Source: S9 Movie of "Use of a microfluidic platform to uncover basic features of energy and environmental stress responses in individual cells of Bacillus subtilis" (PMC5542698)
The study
The authors grow B. subtilis in narrow dead-end side channels of a microfluidic device under constant medium flow, add a stressor to the medium, and follow single-cell lineages for many generations to study activation of the general stress sigma factor σB by energy and environmental stress.

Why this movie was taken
It belongs to the ethanol (environmental stress) experiments. The strain (MTC1920) is immotile and lacks ytvA and rsbU; RsbU is a phosphatase in the environmental branch of the pathway. The frames show the GFP channel only, in greyscale: the PrsbV-mNeonGreen reporter, brighter when σB is more active. Four side channels run vertically, with the mother cells toward the bottom and the feeding/waste channel toward the top. Growth starts in plain medium; the label "+2% ethanol" appears when ethanol is introduced and ethanol then stays in the medium. About 37 °C, one image every 10 min; the printed clock (h:min) runs from 00:00 to 25:40. No scale bar.

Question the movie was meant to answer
How does reporter brightness in cells lacking RsbU compare before and after 2% ethanol is introduced?

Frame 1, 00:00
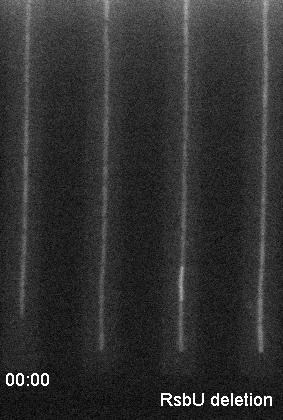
Four files of B. subtilis are growing in dead-end channels fed with plain medium, and their general stress response is near its floor. In unstressed cells, as known from other work, the anti-sigma factor RsbW holds σB inactive and also keeps its antagonist RsbV phosphorylated. Stress frees σB when a phosphatase dephosphorylates RsbV, which then captures RsbW. Environmental stress such as ethanol normally makes the stressosome release RsbT, which switches on the phosphatase RsbU; energy stress acts through a separate phosphatase, RsbP. These cells lack RsbU, so the coming ethanol step tests whether σB can respond without it. Loss of YtvA, a blue-light sensor in the stressosome, should keep illumination from feeding into the pathway.

PrsbV is itself driven by σB, so mNeonGreen reports activity, though the stable protein lags and fades mainly by growth dilution. Nearly all cells show a faint, even signal along each file, consistent with low basal expression. One short stretch near the mother-cell end of the third file is clearly brighter, probably a cell or sister pair that recently had more σB activity. With no ethanol and no RsbU, that could be a spontaneous fluctuation, perhaps through RsbP, but a single frame cannot show its cause.

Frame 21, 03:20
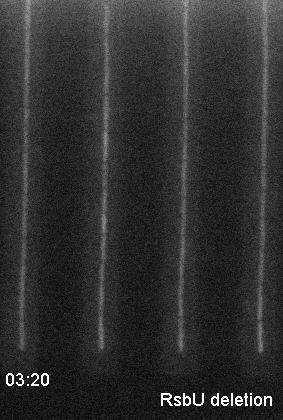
The cells keep σB close to its basal level through more than three hours of growth in plain medium, setting the reference for the ethanol step, which has not yet come. The brighter stretch in the third file moves outward, lengthens and dims at 00:10 and 00:20, and is no longer distinct by 00:30. Its σB activity was therefore probably brief: once new synthesis stops, elongation and division dilute the stable mNeonGreen among descendants while growth below pushes them toward the feeding channel. Markings along the files drift outward at a rate that implies a doubling time near 24 minutes, fast enough to explain both changes.

Cells in the first file fill the previously empty space at the dead end within ten minutes, too fast for growth alone, so they probably slid into it. Elsewhere, slightly brighter stretches appear, such as near the exits of the third and fourth files at 02:50 and midway along the second file at 03:20. These are weak and local, suggesting small cell-to-cell differences in basal expression rather than a shared stress response. Whether RsbP contributes to them cannot be told here.

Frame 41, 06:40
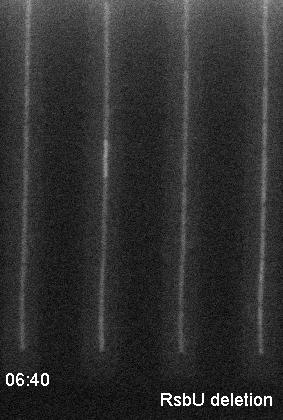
The cells still hold σB near its floor in plain medium, but a few lineages raise it briefly and independently of their neighbours. The clearest case is in the second file. It first stands out in the dead-end third at 06:20, is about twice as bright as its file by 06:30, and is carried past midway by 06:40, its length growing by about a third every ten minutes. That growth in step with its outward movement marks a single cell or a few close relatives, and a shared change in the medium should have affected neighbours too. In the fourth file a similar rise begins beside the dead end at 05:40, peaks around 06:00–06:10 and then spreads outward and fades by 06:40, in keeping with a burst of synthesis followed by dilution and displacement. A weaker one near the dead end of the first file at 06:10 fades sooner.

These rises occur without RsbU or ethanol, so RsbU is not required for them. Chance fluctuations in RsbW–RsbV–σB balance, perhaps with RsbP activity, are possible causes. Some files briefly end short of the exit, then refill, consistent with continued growth and shedding of cells into the feeding channel.

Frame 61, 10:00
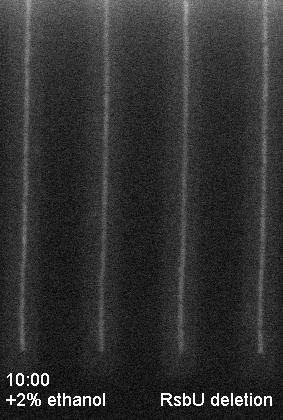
The cells have been in 2% ethanol for about an hour without a shared σB response. The label appears at 09:00, yet at 10:00 PrsbV-mNeonGreen is still about as faint in all four files as just before it. In the paper's wild-type movie, with the same step labelled at the same time, brightness has nearly doubled by 10:00. Here the stressosome may still release RsbT, but with no RsbU to activate, RsbV probably stays phosphorylated and RsbW keeps σB captive. Growth has not slowed either, so ethanol could also have reached these cells later than the label suggests.

Before ethanol, isolated rises continue. The bright lineage in the second file leaves by 07:00, and another passes from midway at 08:00 to the exit at 08:20; one in the fourth file does the same around 08:00. With a doubling time near 24 minutes, displacement alone carries such cells out, so rapid loss need not mean σB switched off.

In the first file a cell near the dead end bulges to one side from about 08:00 and is pushed outward by the cells below. It is only a faint cloud at 09:20 and a gap at 09:30, so it probably lysed, perhaps from a wall defect that predates ethanol. Its neighbours close the gap by 09:50.

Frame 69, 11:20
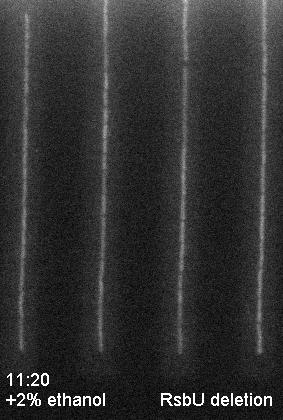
The cells raise their reporter level gradually and together between one and two hours into ethanol. From about 10:20 PrsbV-mNeonGreen climbs in all four files, reaching about 1.4 times its pre-ethanol level by 11:20 without any sharp pulse. Better focus does not account for it, because the signal summed across each cell's width rises as well. Growth slows over the same period: the doubling time read from outward drift along the files lengthens from about 24 to 28 minutes. Slower dilution of a stable protein could therefore explain much of the rise even with unchanged synthesis, though a small gain in σB activity without RsbU, perhaps through RsbP, could add to it. In wild-type cells the same step instead gives a pulse of about two and a half times that is already fading by 10:50, so the slow rise here is a different kind of change.

Single-cell differences persist. In the second file, what is probably one brighter lineage lies in the dead-end third at 10:50, is midway at 11:10 behind a gap, and is about two-thirds of the way to the exit by 11:20, when the gap has closed. That progression shows that cells below it keep growing in ethanol.

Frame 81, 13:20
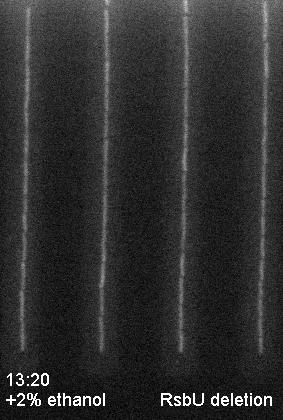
The cells complete their slow rise by about 11:50 and then settle onto a sustained plateau, roughly 1.4 to 1.5 times the pre-ethanol level, more than four hours into ethanol. PrsbV-mNeonGreen peaks at about 1.6 times that level and eases back slightly by 13:20, in all four files together, so the change is shared but small and nothing like a population-wide pulse. Growth continues at a doubling time near 31 minutes, against 24 before ethanol. If synthesis per cell volume stayed the same, that slowing alone would raise a stable protein about 1.3-fold, so basal expression with slower dilution accounts for most of the plateau. Weak RsbP-dependent activity remains possible for the rest. The missing pulse supports the idea that the ethanol signal stalls without RsbU.

Small differences between cells persist: cells near the dead end of the third file are somewhat brighter at 12:20, and a short stretch midway along it stands out at 13:20. Neighbouring files do not share these, which suggests local fluctuations. File ends near the exits retreat and refill as cells are shed, making general growth arrest an unlikely reason for the missing response.

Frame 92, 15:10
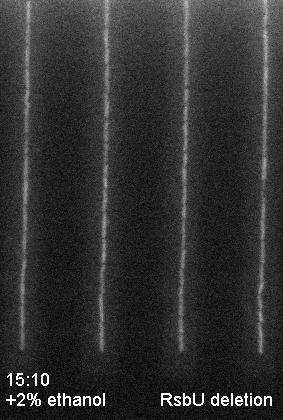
The cells still show no σB pulse about six hours into ethanol, but hold the modestly raised plateau while growing somewhat more slowly than in plain medium. PrsbV-mNeonGreen stays about one and a half times its pre-ethanol level along all four files, with only small local rises. A slightly brighter stretch close to the dead end of the third file at 14:00 moves steadily toward the exit by 14:50, and a similar one in the fourth file goes from near the dead end at 14:20 to about midway at 15:10.

If each marks one lineage carried by growth of the cells below it, its distance from the dead end doubles in roughly half an hour, and the drift of markings in all four files gives about 31 minutes. Whole files can also slide: the second sits off its dead end at 14:30 and is back soon after. Because doubling took about 24 minutes before ethanol, this rate fits the suggestion that slower dilution lifted the baseline. It is still brisk growth, so poor growth is an unlikely reason for the missing pulse, leaving the block at RsbU as the better explanation. The moving stretches probably reflect brief fluctuations inherited by descendants, with RsbP a possible source.

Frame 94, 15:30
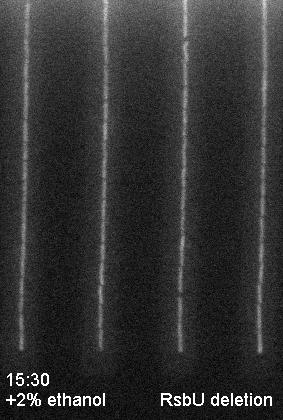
The cells keep σB close to its modest plateau more than six hours into ethanol, with no shared pulse. PrsbV-mNeonGreen changes no more along the four files than the flicker between neighbouring frames, as expected if RsbV remains mostly phosphorylated and RsbW keeps σB captive without RsbU.

The modestly brighter stretch midway along the fourth file at 15:10 is no longer distinct by 15:20. At the growth rate estimated earlier, it should still lie inside the channel, so export alone does not readily explain its loss. Dilution over ten minutes would also be small, so its slight excess probably fell below the frame-to-frame variation. Such faint markers are poor guides to growth one at a time, but the outward drift of markings across all four files still gives a doubling time near 31 minutes.

The second file ends just short of the exit at 15:20 and reaches it again by 15:30, consistent with cells still growing and shedding, though sliding could contribute.

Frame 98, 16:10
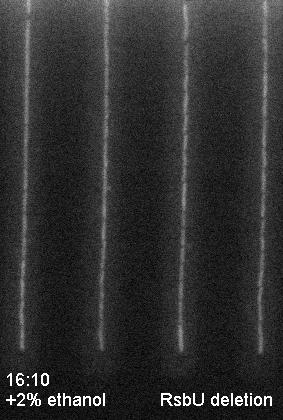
The cells still mount no shared σB pulse about seven hours into ethanol: PrsbV-mNeonGreen stays near its modest plateau along all four files, as it should if the ethanol signal cannot pass RsbU to reach RsbV.

The one difference that grows is at the dead end of the third file, where the mother cell, perhaps with a close relative, brightens from 15:50 to reach nearly one and a half times its file by 16:10, while its neighbours and the other mother cells do not. A cell at the dead end is not carried away by growth, so a small rise in synthesis could stay visible there for longer. The rise is probably a local fluctuation or a sign of stress in that one cell, with RsbP a possible but untested source.

A slightly brighter stretch in the dead-end half of the second file shifts toward the exit between 15:30 and 15:40, then blends in, in keeping with continued growth below it. The fourth file falls just short of the exit at 16:00 and reaches it again by 16:10, also consistent with growth and shedding.

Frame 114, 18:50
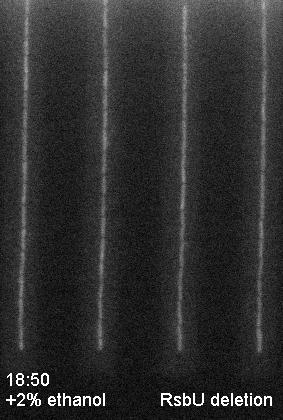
A few lineages raise the reporter without RsbU, one of them strongly, while the population as a whole holds its plateau in ethanol. In the second file a stretch past midway brightens at 16:50, is more than twice as bright as its file near the exit at 17:00, the strongest rise so far, and is shed by 17:20. Its outward track and its lack of a distinct precursor at 16:40 point to a fast σB burst, uneven among relatives, rather than cells pushed in from the feeding channel. RsbP or a chance loss of RsbW control could be the source. Weaker bursts follow in the fourth file (17:10–17:50) and the first (18:20–18:40), each riding outward. The promoter and mNeonGreen can therefore still respond in ethanol, so the low baseline is not reporter failure.

The third file loses its brighter mother cell. It is bright at 16:10 and gone at 16:20, leaving a gap about one cell long that neighbours fill by 16:40. Stable protein cannot dilute away in ten minutes, so the cell probably lysed. A second gap appears midway along that file at 17:40 and closes by 17:50, a separation or another loss. All four files are about as bright at 18:50 as at 16:10.

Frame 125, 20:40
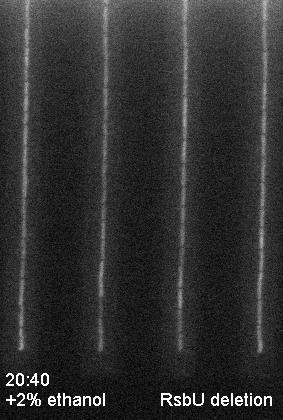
The cells still show no strong shared σB response more than eleven hours into ethanol, which keeps the block at RsbU the best explanation. PrsbV-mNeonGreen holds its plateau through 20:20, and the slightly brighter look of several files at 20:40 is too small and too recent to call a population response.

Two cells brighten and then abruptly lose their signal. In the fourth file, a cell near the dead end is nearly twice as bright as its file at 19:10, and at 19:20 a gap sits where growth would have carried it; the gap moves outward at 19:30 and is closed by 19:40. Lysis is the likeliest reason, since stable mNeonGreen cannot dilute away in ten minutes. In the second file, a lineage in the dead-end third brightens from about 20:10 to 20:30, but by 20:40 its innermost part has dimmed well below its file, leaving an abrupt edge under the cells that stay bright. That cell is probably leaking too, and its bright relatives are being pushed outward by the growing cells below. A brief rise before each loss may mean that damaged cells free some σB, though two cases could be chance.

Weaker local rises in the third file and in the first file's mother cell fit independent fluctuations.

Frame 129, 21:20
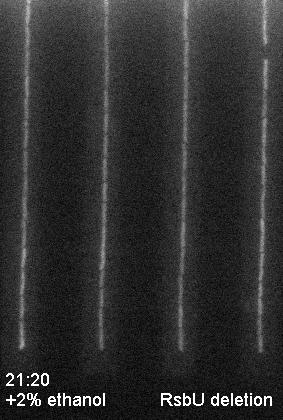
The cells go on growing in ethanol without a shared σB pulse about twelve hours in. PrsbV-mNeonGreen averaged over the files is hardly higher at 21:20 than at 20:40, so the slight brightening noted then was not the start of a response.

In the second file, the cell that had dimmed at the inner edge of the brighter lineage by 20:40 fades further at 20:50, leaves a gap at 21:00, and the file is closed again by 21:10. Such local loss of signal is probably lysis, because a stable protein would not dilute away so fast. The cells below then extend to push the rest of the lineage outward, roughly doubling their length in the half hour from 20:50. This supports the earlier growth estimate, and so again argues against poor growth as the reason for the missing pulse.

The first file's mother cell stays modestly brighter throughout, consistent with a local rise that is not carried away. A gap near the exit of the fourth file at 21:20 probably marks cells separating before they are shed.

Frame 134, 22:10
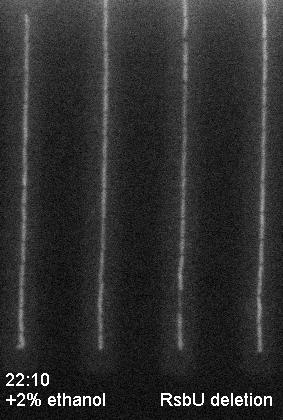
One lineage raises the reporter over about half an hour, while the population still shows no shared σB response about thirteen hours into ethanol. In the first file, a stretch midway along is slightly bright at 21:30, then grows longer and brighter through 22:00 as it moves outward. Growth alone would dilute stable mNeonGreen, so synthesis is probably outpacing dilution during a brief burst of σB activity. Its neighbours stay faint, so the trigger is probably internal, such as RsbP activity or a chance lapse in RsbW control.

The lineage's distance from the dead end rises by about a fifth every ten minutes, implying a doubling time near 35 minutes. This is the firmest evidence yet that cells grow well in ethanol. At that pace it would reach the exit by 22:10, when it is gone and the file ends just short of the exit, so it was probably shed while still bright.

Near the dead end of the third file, a brighter stretch sits above a dimmer cell or two at 22:10, another local difference.

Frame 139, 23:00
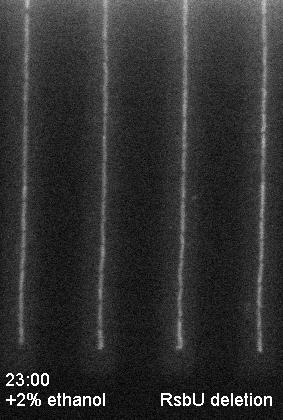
The first file loses its mother cell, probably by death and lysis, while the population still shows no shared σB response about fourteen hours into ethanol. That cell bends sideways against the dead end from 22:10 to 22:30, perhaps crowded by growth above it or misshapen by a wall defect. Its signal is faint at 22:40 and all but gone by 22:50, too fast for dilution of a stable protein, although slipping out of focus is possible. The next cell then reaches partway into the vacated space by 23:00, by growing or sliding. The brightness I earlier read as a local rise in this mother cell may instead reflect its changing shape or failing health.

In the third file, the dimmer cell or two noted at 22:10 sit where there is a clear gap at 22:20, perhaps another lysis. The file closes by 22:30, faster than growth from below alone would predict, so sliding probably helped. PrsbV-mNeonGreen stays low elsewhere, so these losses trigger no obvious σB burst in neighbours.

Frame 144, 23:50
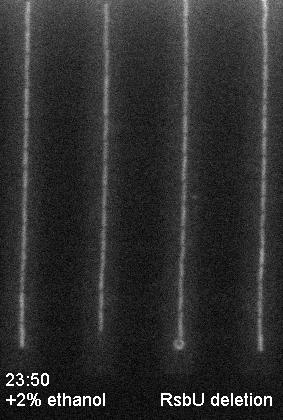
The second file loses its mother cell, while the population still shows no shared σB response nearly fifteen hours into ethanol. That cell fades at 23:20 and is gone by 23:30, again too fast for dilution, so it probably lysed, with sliding or defocus less likely. The gap is about one cell long and stays empty through 23:50, perhaps because a wall remnant blocks it or because growth simply pushes the file outward.

The third file's mother cell hooks sideways by 23:10 and forms a small ring by 23:40. Its dark centre suggests a rod curling under pressure from growing neighbours, since a rounded cell would be filled with cytoplasmic mNeonGreen.

In the first file, the cells that replaced the lost mother brighten from about 23:20. Their bright stretch lengthens by roughly a quarter every ten minutes without obviously dimming, so synthesis probably keeps pace with growth. This is another local σB rise without RsbU, perhaps through RsbP.

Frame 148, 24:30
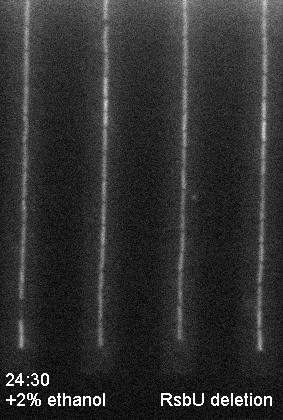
Two lineages raise σB strongly about fifteen hours into ethanol, but their neighbours stay near the plateau, so there is still no shared response. In the fourth file, a bright stretch in the dead-end third at 24:00 roughly doubles in length and moves well past midway by 24:30 without dimming, so synthesis must at least match dilution. Its distance from the dead end doubles in about half an hour, confirming good growth. The second file brightens similarly from about 24:10. RsbP activity or chance lapses in RsbW control could cause both.

Cells near the dead ends keep dying. The third file's curled mother vanishes between 24:00 and 24:10, probably by lysis. In the first file, the cell next to the mother is nearly gone by 24:10, while the mother lengthens by about half by 24:30. The gap moves outward with her growth, perhaps because an unlabelled remnant transmits the push. The second file refills its dead end by 24:20, so no lasting remnant blocks it there.

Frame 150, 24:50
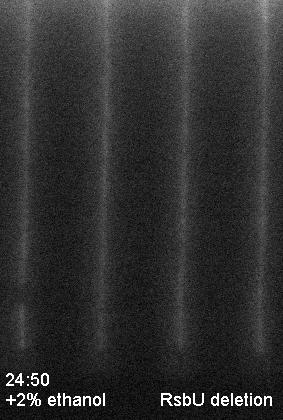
The two lineages with raised σB are carried toward the exits by growing cells, while the rest of the population shows no shared response through 24:40. In both the second and fourth files, the inner edge of the bright stretch moves about a fifth farther from the dead end in ten minutes. This implies a doubling time near 35 minutes for the cells below. The second file's stretch lengthens without clearly dimming, so synthesis probably still offsets dilution.

The first file's mother cell also lengthens by about a quarter every ten minutes through 24:50. The gap above her keeps its width while moving outward, which strengthens the idea that an unlabelled remnant of her dead neighbour transmits the push. She grows well despite that neighbour's loss and nearly sixteen hours in ethanol.

The uniform fading of PrsbV-mNeonGreen at 24:50 is loss of focus, so σB activity cannot be judged then, nor whether the bright lineages have been shed.

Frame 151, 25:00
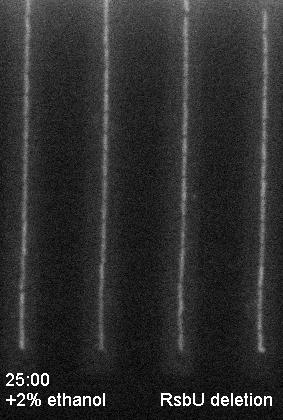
The cells are back near their low plateau about sixteen hours into ethanol, still without a shared σB response. With focus recovered, PrsbV-mNeonGreen is again modest and fairly even along all four files, confirming that the fading at 24:50 was not a fall in σB activity. Neither of the strongly bright lineages in the second and fourth files remains distinct. They were nearing the exits by 24:40 and stable protein cannot dilute away in twenty minutes, so they were probably shed. The fourth file now ends just short of its exit, as expected if cells have recently left.

In the first file, the gap above the mother cell closes within ten minutes. Her growth alone, at about a quarter per interval, would not quite fill it, so cells above probably slid inward as well. If a remnant of her dead neighbour had been holding the gap open, as I suggested earlier, it has now collapsed or been displaced; the idea remains unproven.

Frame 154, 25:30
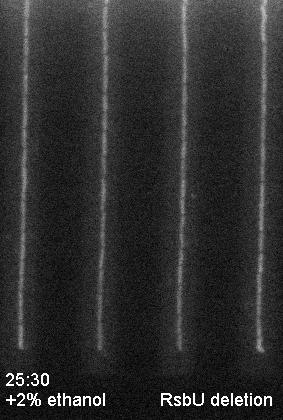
The cells remain near their low plateau more than sixteen hours into ethanol and keep growing, still without a shared σB response. PrsbV-mNeonGreen stays faint and fairly even along all four files, as expected if RsbV remains mostly phosphorylated without RsbU.

In the fourth file, a modestly brighter stretch just past midway at 25:10 lies well toward the exit by 25:20, and brighter cells, probably the same lineage, are near the exit at 25:30. Its distance from the dead end rises by about a quarter in the first ten minutes, consistent with the half-hour doubling estimated earlier, though sliding could add to it. That file also extends from just short of the exit at 25:20 to reach it by 25:30. The first file's outermost cells separate by a small gap at 25:20 and are probably shed by 25:30.

The fourth file's mother cell has a short sideways foot against the dead end throughout, probably bent by crowding. Mothers that bent in other files were later lost, but this one persists.

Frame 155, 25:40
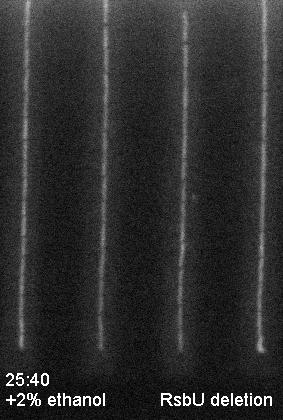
The cells end the movie on the same modest plateau they have held since about two hours into ethanol, more than sixteen hours in. PrsbV-mNeonGreen changes no more than the usual frame-to-frame flicker along most of the four files. The third file retreats from its exit by 25:40, having reached it at 25:30, so its outermost cells were probably shed into the feeding channel. The fourth file's bent mother cell is still present and is now about 1.3 times as bright as its file, having been no brighter than it at 25:10 and 25:20. The bend, overlapping cell parts or a local σB rise could cause this.

Across the whole movie, ethanol raised the baseline to roughly 1.4–1.5 times its earlier level, slowly and in all files, but produced no shared σB pulse, while doubling lengthened from about 24 to 31 minutes. Slower dilution accounts for most of that rise. The simplest reading is that the ethanol signal cannot reach RsbV without RsbU, so RsbW keeps σB captive. Isolated bursts, before and after ethanol alike, show that σB can still be freed and the reporter can still respond, perhaps through RsbP. This movie contains no RsbU-positive cells, so the size of the lost response must come from other experiments.

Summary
In *B. subtilis*, RsbW holds σB inactive until dephosphorylated RsbV captures RsbW. Ethanol normally reaches RsbV through the stressosome, RsbT and RsbU; energy stress uses RsbP (PMC7522486). These cells lack RsbU, and PrsbV-mNeonGreen reports their σB activity.

In plain medium the four files stayed faint and doubled in about 24 minutes, apart from bright lineages that were carried out and shed (00:00, 05:40–06:50, 08:00). Ethanol was labelled from 09:00. Cells showed no change by 10:00. From 10:20 to 11:50 all files brightened gradually, then held about 1.4–1.5 times their earlier level until 25:40, while doubling slowed to about 31 minutes. Slower dilution of a stable reporter would by itself give about 1.3-fold. No shared pulse appeared.

Strong rises stayed confined to single lineages, for example 16:50–17:10, 21:30–22:00 and 24:00–24:40. Cells kept growing and shedding, although single cells disappeared abruptly from 09:30 onward and more often near the dead ends late in the movie, probably by lysis. The uniform dimming at 24:50 was loss of focus.

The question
Without RsbU, 2% ethanol causes no pulse in reporter brightness, only a slow, sustained and shared rise of about 1.4–1.5-fold. Compare 08:50 with 10:00, 11:50, 13:20 and 25:40. Focus does not explain the rise, because the signal summed across the cells' width rises too; slower growth explains most of it. In the paper's wild-type movie with the same step, brightness reaches about two and a half times its starting level by 10:10 and is back near the start by 11:50.

The movie answers the question clearly for the missing pulse. Whether the small rise includes any extra σB activity stays open, because cell autofluorescence and synthesis rate are not measured separately. Bursts show that the reporter still works; they are about as frequent per file-hour, and mostly about as strong, before ethanol as after.

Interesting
1. Single lineages raise the reporter without RsbU or ethanol (00:00, 06:30) and with ethanol (17:00, 22:00, 24:30). RsbP activity or chance lapses in RsbW control could free σB; models of the core circuit show that noise alone can produce pulses (PMC10431680). I am fairly sure of the bursts, and that ethanol does not make them much commoner, but unsure of the cause. Deleting *rsbP* as well would test it.

2. Cells near the dead ends bulge, bend, curl or vanish: a side-bulged cell in the first file by 09:30, the third file's mother by 16:20, a fourth-file cell by 19:20, the first file's mother by 22:50, the second's by 23:30 and the third's ring by 24:10. Several were modestly brighter than their file just beforehand (16:10, 19:10, 20:30, 23:10), so damage may free some σB, or the shape may change brightness. The losses are clear, death likely, the link to σB only a guess. A membrane-integrity dye, phase contrast and ethanol-free controls would help.

3. Cells grow on in ethanol without a σB pulse, so a pulse may be dispensable for growth at this dose. Strains with different σB response profiles also competed about equally in 2% ethanol (PMC10900884). I am moderately sure. Comparing growth of *sigB*-null, *rsbU*-null and RsbU-positive cells across doses would test it.

